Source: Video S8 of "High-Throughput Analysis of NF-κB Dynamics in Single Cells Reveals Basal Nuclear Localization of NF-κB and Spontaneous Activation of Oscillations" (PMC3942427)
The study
The authors develop an automated method to segment and track single living cells and measure how the transcription factor NF-κB is distributed between nucleus and cytoplasm over time, with different doses of the inflammatory signal TNF-α.

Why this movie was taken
It is an example of one tracked cell given 10 ng/ml TNF-α, added at the second time point. Cells are GFP-p65 knock-in mouse embryonic fibroblasts; green is p65, an NF-κB subunit, at physiological levels. Confocal, 20× objective, open pinhole (about 10.7 µm slice, roughly the whole cell thickness), one image every 6 min. Top left: close-up of the tracked cell; top right: the same cell with neighbours; axes appear to be pixel positions, and there is no scale bar. The number above is the frame (000 to 060). Bottom: NT(t), nuclear divided by total GFP signal after background subtraction (possible range 0 to 1), against time in hours, 0 to 6 h. The nuclear dye (Hoechst) used for segmentation is not shown.

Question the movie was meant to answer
How does the distribution of p65 between nucleus and cytoplasm in a single cell behave over the hours after TNF-α is added?

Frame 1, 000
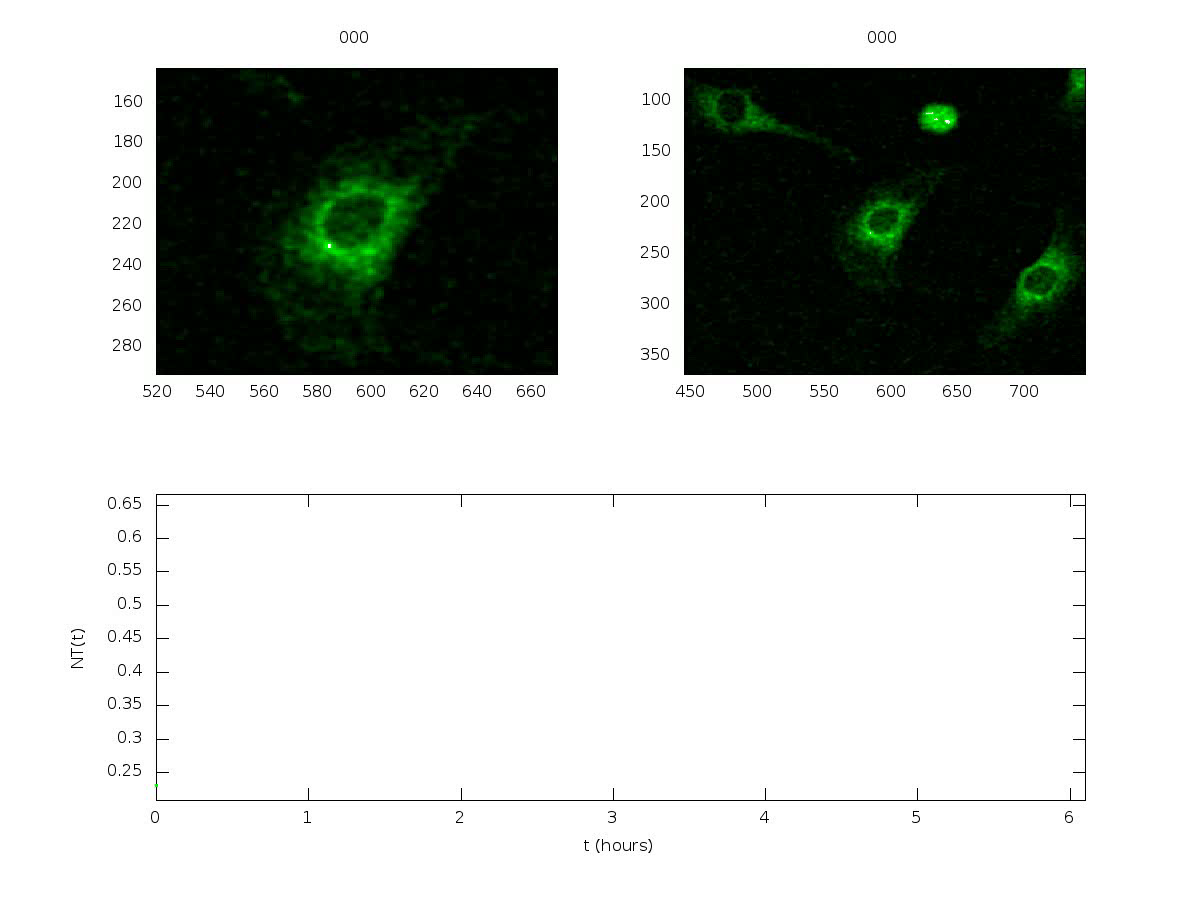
These fibroblasts are resting, holding NF-κB in the cytoplasm ready for a signal. In the tracked cell GFP-p65 is concentrated around a dark oval nucleus and thins out into the flat processes, and NT is only about 0.23. The two well-resolved spread neighbours show the same dark nucleus, so this is the shared unstimulated state. The perinuclear signal is probably strongest because the cell body is thickest there. Some of the faint nuclear signal may be cytoplasm above and below the nucleus, since the slice spans nearly the whole cell, so 0.23 need not all be nuclear p65.

From other work, p65 dimers are retained by IκB proteins, which mask nuclear localization signals and promote export. TNF-α binding to its receptor activates the IKK kinase, which marks IκBα for degradation. Freed p65 enters the nucleus and switches on inflammatory genes, along with those for its own inhibitors, IκBα and A20. Newly made IκBα carries p65 back out, closing a delayed negative feedback loop.

TNF-α arrives at the next time point, so this frame is the baseline. The experiment asks how fast p65 enters, and whether it then stays, leaves or cycles. The compact, bright round cell nearby is probably detached, dying or dividing, so it is a poor guide to resting localization.

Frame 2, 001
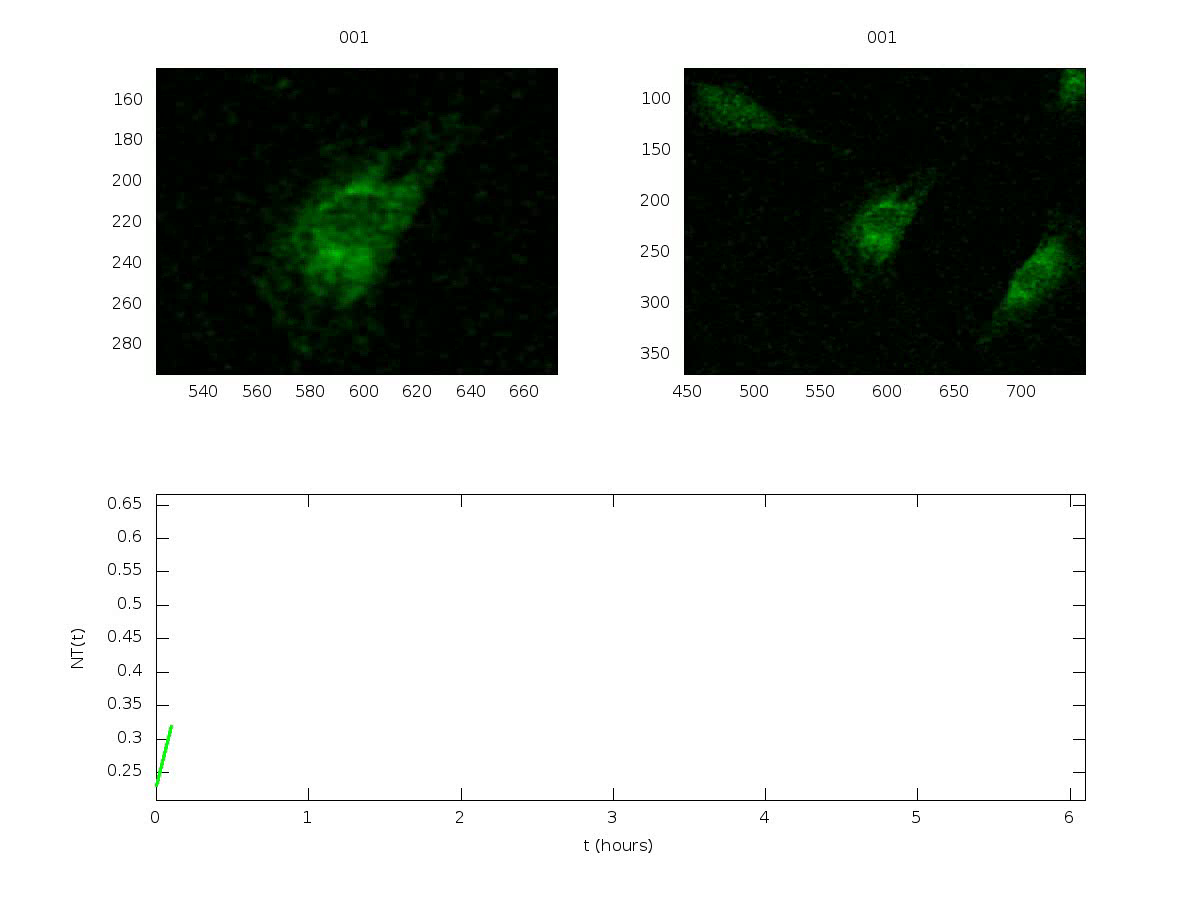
The sharp boundary between nucleus and cytoplasm has faded in all three spread fibroblasts, and the tracked cell's NT has risen from about 0.23 to 0.32, but this is not yet convincing evidence of p65 entry. The tracked cell still has a dimmer nuclear area with brighter cytoplasm beside it, while its neighbours look almost even.

TNF-α is added at about this time point, so p65 has had at most a few minutes to respond. From other work, receptor signalling, IKK activation and IκBα breakdown usually take several minutes before much p65 accumulates in the nucleus. The cells are also dimmer and blurrier, so a focus shift during addition probably mixed cytoplasmic signal into the nuclear area and raised NT. Some early import is possible; a nucleus brighter than its cytoplasm would settle it.

The round cell has vanished, probably dislodged by the added liquid, which fits weak attachment but does not distinguish dying from dividing.

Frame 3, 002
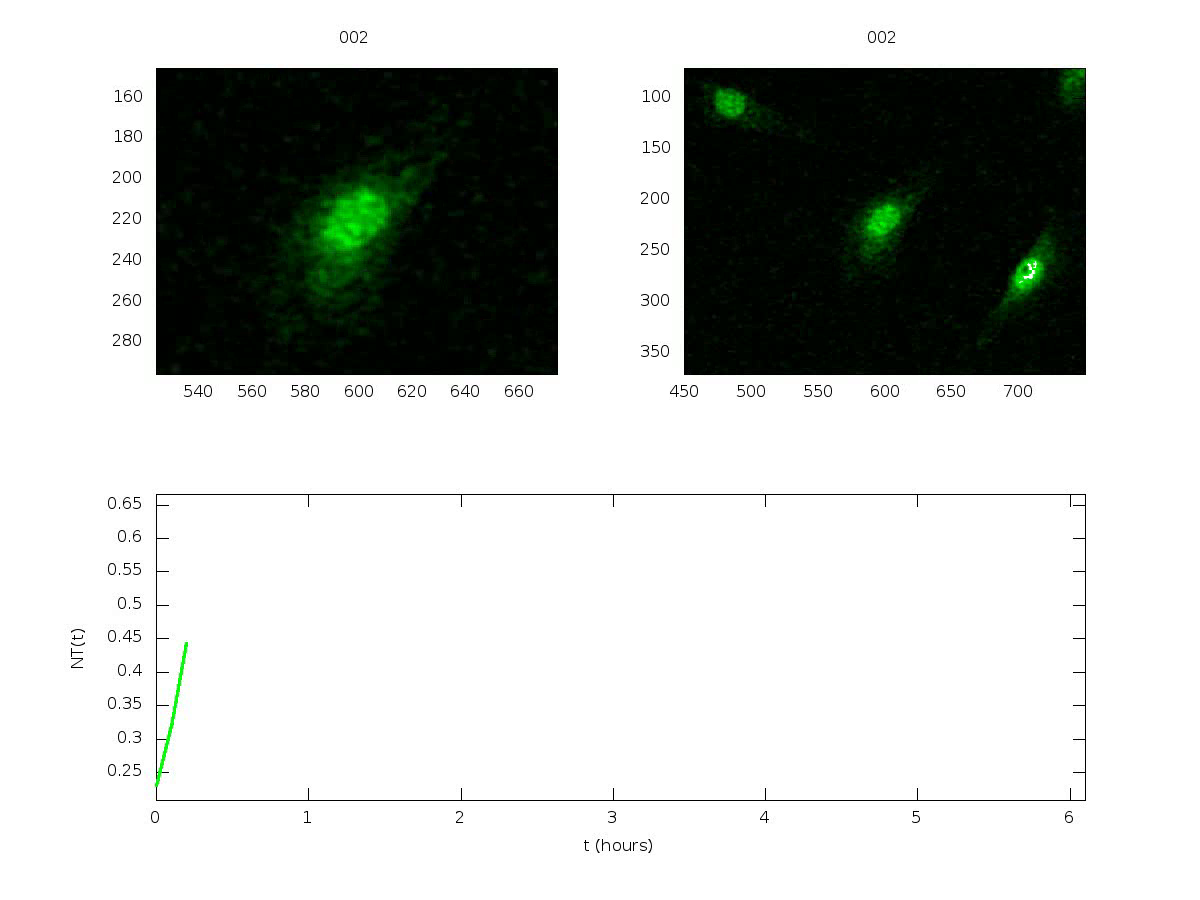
The fibroblasts are now moving NF-κB into their nuclei. In the tracked cell the nucleus has changed from the dimmest to the brightest part of the cell body, while the surrounding cytoplasm has faded and NT has climbed from about 0.32 to 0.44. This is the reversal the last note was waiting for, and blur alone could not produce it. It also makes it likelier that part of the earlier rise was real import.

Six minutes is too short to make much new fluorescent p65, so existing p65 is relocating. Underneath, IKK has probably triggered enough IκBα breakdown to unmask p65's nuclear localization signals, so import outpaces export. NT below 0.5 means over half the signal is still outside the nucleus, but spread through a larger volume.

Both well-resolved neighbours have switched too, which points to a shared response to TNF-α. The brightest neighbour's nucleus contains white, probably saturated pixels, so its level should not be compared.

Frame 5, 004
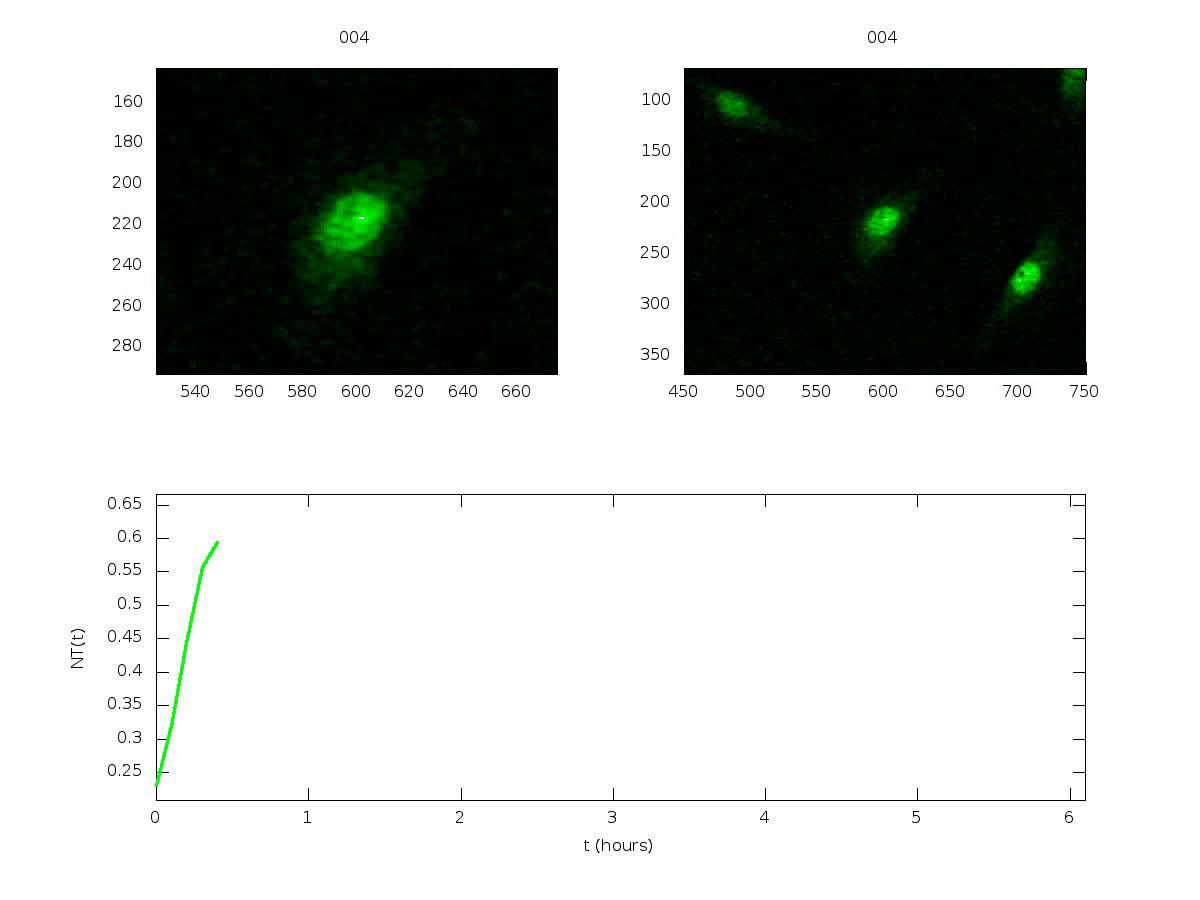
The tracked fibroblast has now moved most of its measured p65 into the nucleus, but net entry is slowing. NT rises from about 0.44 to 0.56 in the first six minutes, then only to about 0.60 in the next six, roughly 18 minutes after TNF-α. The cytoplasm and processes dim while the nucleus stays bright, as expected if the existing pool is being emptied.

The slowing probably means that less freed p65 remains to import and that export is starting to balance entry. New IκBα could also contribute, but in other work it usually takes longer to build up enough to pull p65 out, and nothing here shows net exit yet.

The brightest neighbour also keeps a strongly nuclear signal, with small dark patches that are probably nucleoli, where p65 is relatively scarce. The other well-resolved neighbour's nucleus looks dimmer and less distinct in this last frame; focus could explain that, so it is not yet evidence of export.

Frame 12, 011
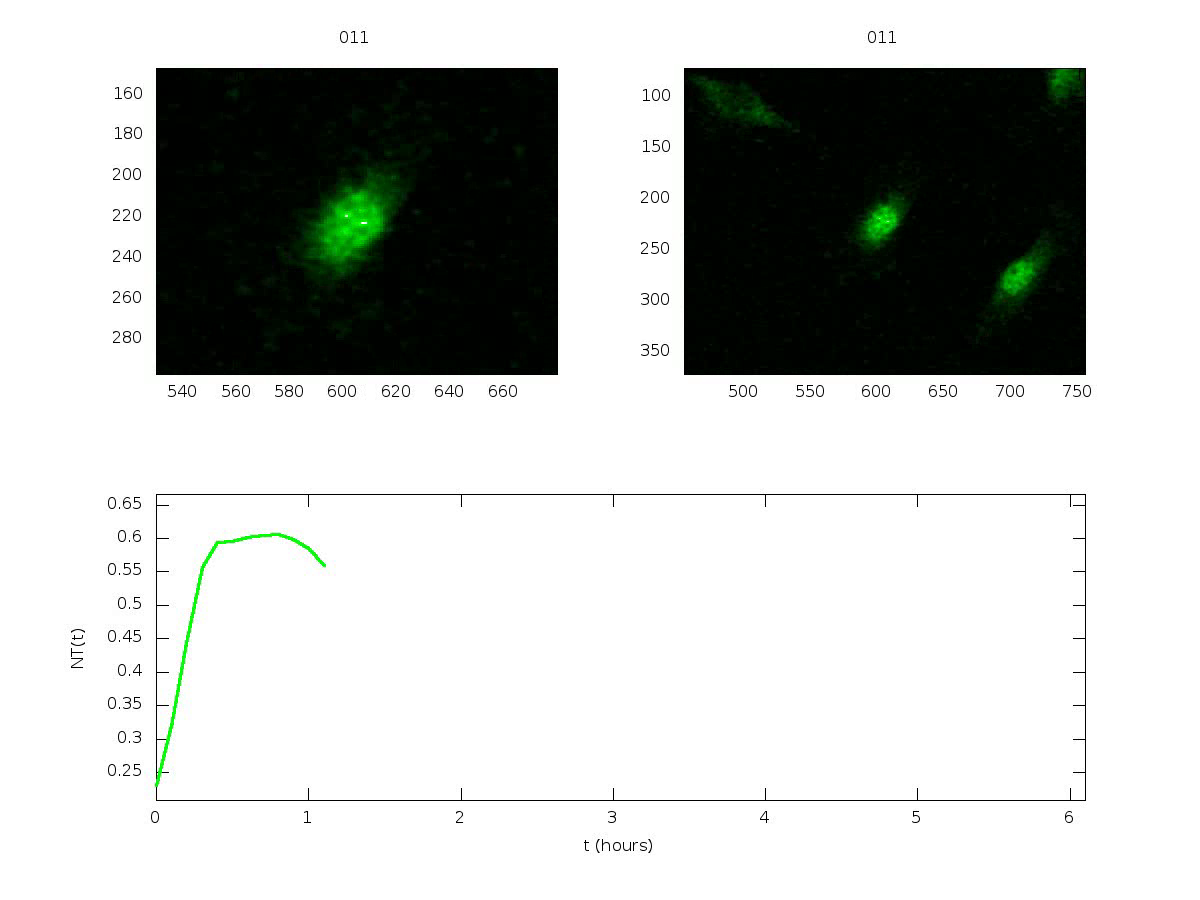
The tracked fibroblast holds NF-κB at a near-steady nuclear level for about 25 minutes, then begins returning it to the cytoplasm. NT creeps only from about 0.60 to 0.605, peaking roughly 40 minutes after TNF-α, then falls in steepening steps to about 0.56. The nucleus is still brightest, but its edge now blends into brighter surrounding cytoplasm, so most p65 has yet to leave.

The plateau probably reflects import balanced by export, with p65 still shuttling. The turn fits the time needed to transcribe and translate new IκBα, which would accelerate export as it accumulates; A20 damping IKK could help. Neither inhibitor is visible here.

The neighbours keep different schedules. The dimmer one lost its nuclear peak well before the tracked cell turned, and its p65 is now spread through the cell body, so its earlier fading was probably real export rather than focus. The brighter neighbour remains mainly nuclear, with more cytoplasmic signal. The cells entered together but are leaving at different times.

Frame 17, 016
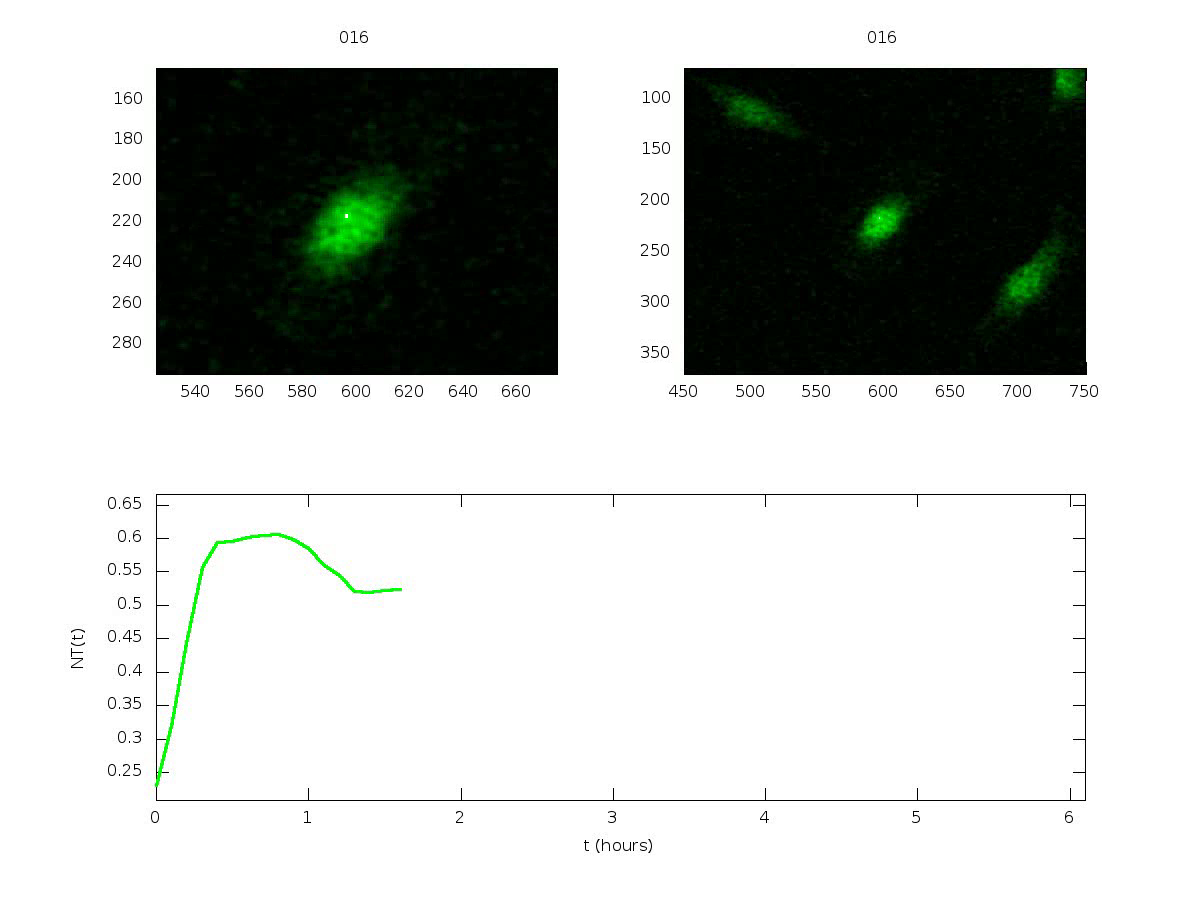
The tracked fibroblast stops returning NF-κB to the cytoplasm well short of its resting state. NT falls from about 0.56 to 0.52 within some 12 minutes, then stays level to about 90 minutes after TNF-α; the last upturn, about 0.005, is too small to call re-entry. Only about a quarter of the initial rise has been undone, and the nuclear region is still brightest, though it grades into the surrounding cytoplasm.

Import and export have probably come back into balance at a lower nuclear level. If TNF-α is still present, residual IKK activity could keep destroying some of the new IκBα, so the feedback restrains p65 without fully clearing it from the nucleus. Cytoplasm overlapping the nucleus could also raise NT somewhat.

The brighter neighbour goes further: its distinct nuclear peak dissolves and p65 spreads along the cell body. The dimmer neighbour moves the other way, its middle brightening by about half over the last 18 minutes, though without a sharp nuclear edge. That could be a weak second entry, or a thicker or better-focused cell body, since the whole cell brightens. The same dose is therefore giving different degrees of retention, as well as different exit times.

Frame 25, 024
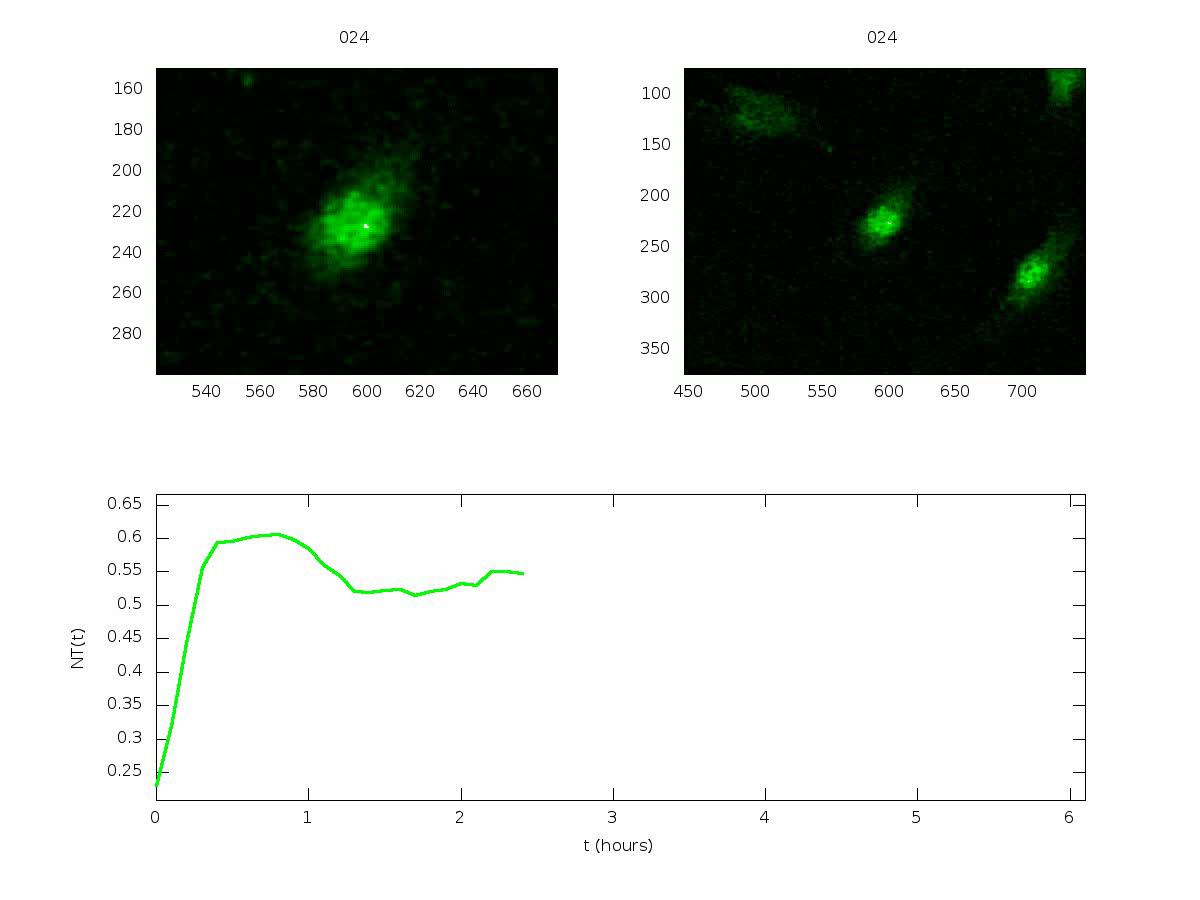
The fibroblasts are sending NF-κB back into their nuclei, weakly in the tracked cell and strongly in its brighter neighbour. The tracked cell's NT bottoms near 0.515, about 95 minutes after TNF-α, then climbs unevenly to about 0.55 and levels off, recovering over a third of what it had lost. The earlier "balance at a lower level" now looks more like a shallow trough.

The brighter neighbour regains a distinct nuclear peak within about 25 minutes and keeps it, with more cytoplasmic signal by the end. Having first emptied its nucleus of that peak, it gives the clearer evidence of a second entry. The dimmer neighbour's central brightening tops out about 95 minutes after TNF-α and is gone some 12 minutes later, leaving p65 diffuse.

Probably IκBα synthesis fell as p65 left the nucleus, while persisting IKK activity kept destroying the protein, freeing p65 again. The tracked cell's two peaks are about 85 minutes apart and the brighter neighbour's about 105, near the 90-minute interval most often measured between peaks in GFP-p65 knock-in fibroblasts (PMC4798970). The tracked cell's rise is small enough that nuclear segmentation or cytoplasmic overlap could contribute.

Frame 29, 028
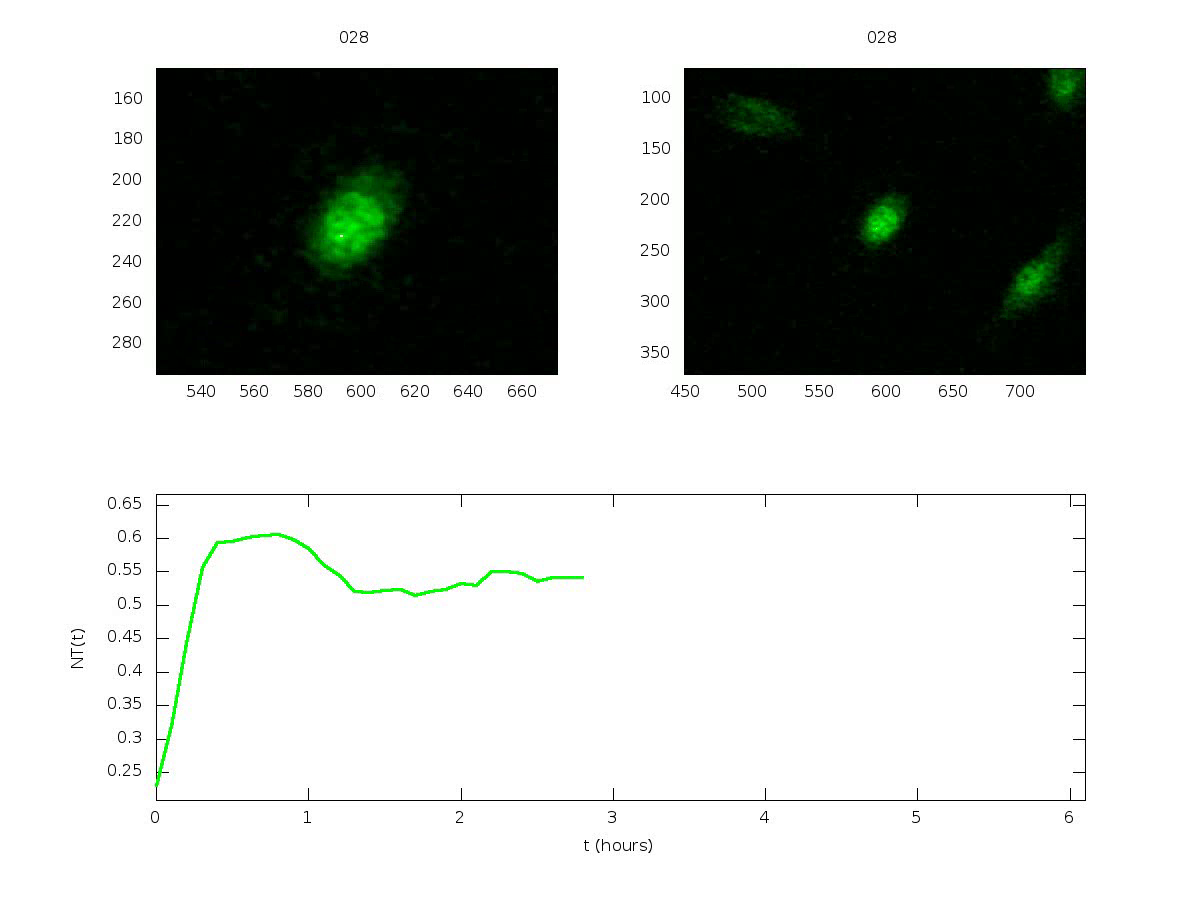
The tracked fibroblast is holding NF-κB at an intermediate nuclear level, while its brighter neighbour appears to be starting a second export. The tracked cell's NT slips from about 0.55 to 0.535, then settles near 0.54 until about 160 minutes after TNF-α. That dip is no larger than its earlier small wobbles, so it is not a clear second exit. Its nucleus remains brightest, though the cell's visible outline becomes more compact, perhaps because its process is retracting or thinning.

In the brighter neighbour the compact nuclear peak softens and p65 spreads along the cell body, with the nuclear region still somewhat brighter. Probably p65's second stay in the nucleus made a new round of IκBα, which is now carrying it out. In the tracked cell, IκBα synthesis and breakdown may be nearly matched, damping the cycle while p65 keeps shuttling. The dimmer neighbour stays diffuse, so the three cells still differ under the same dose.

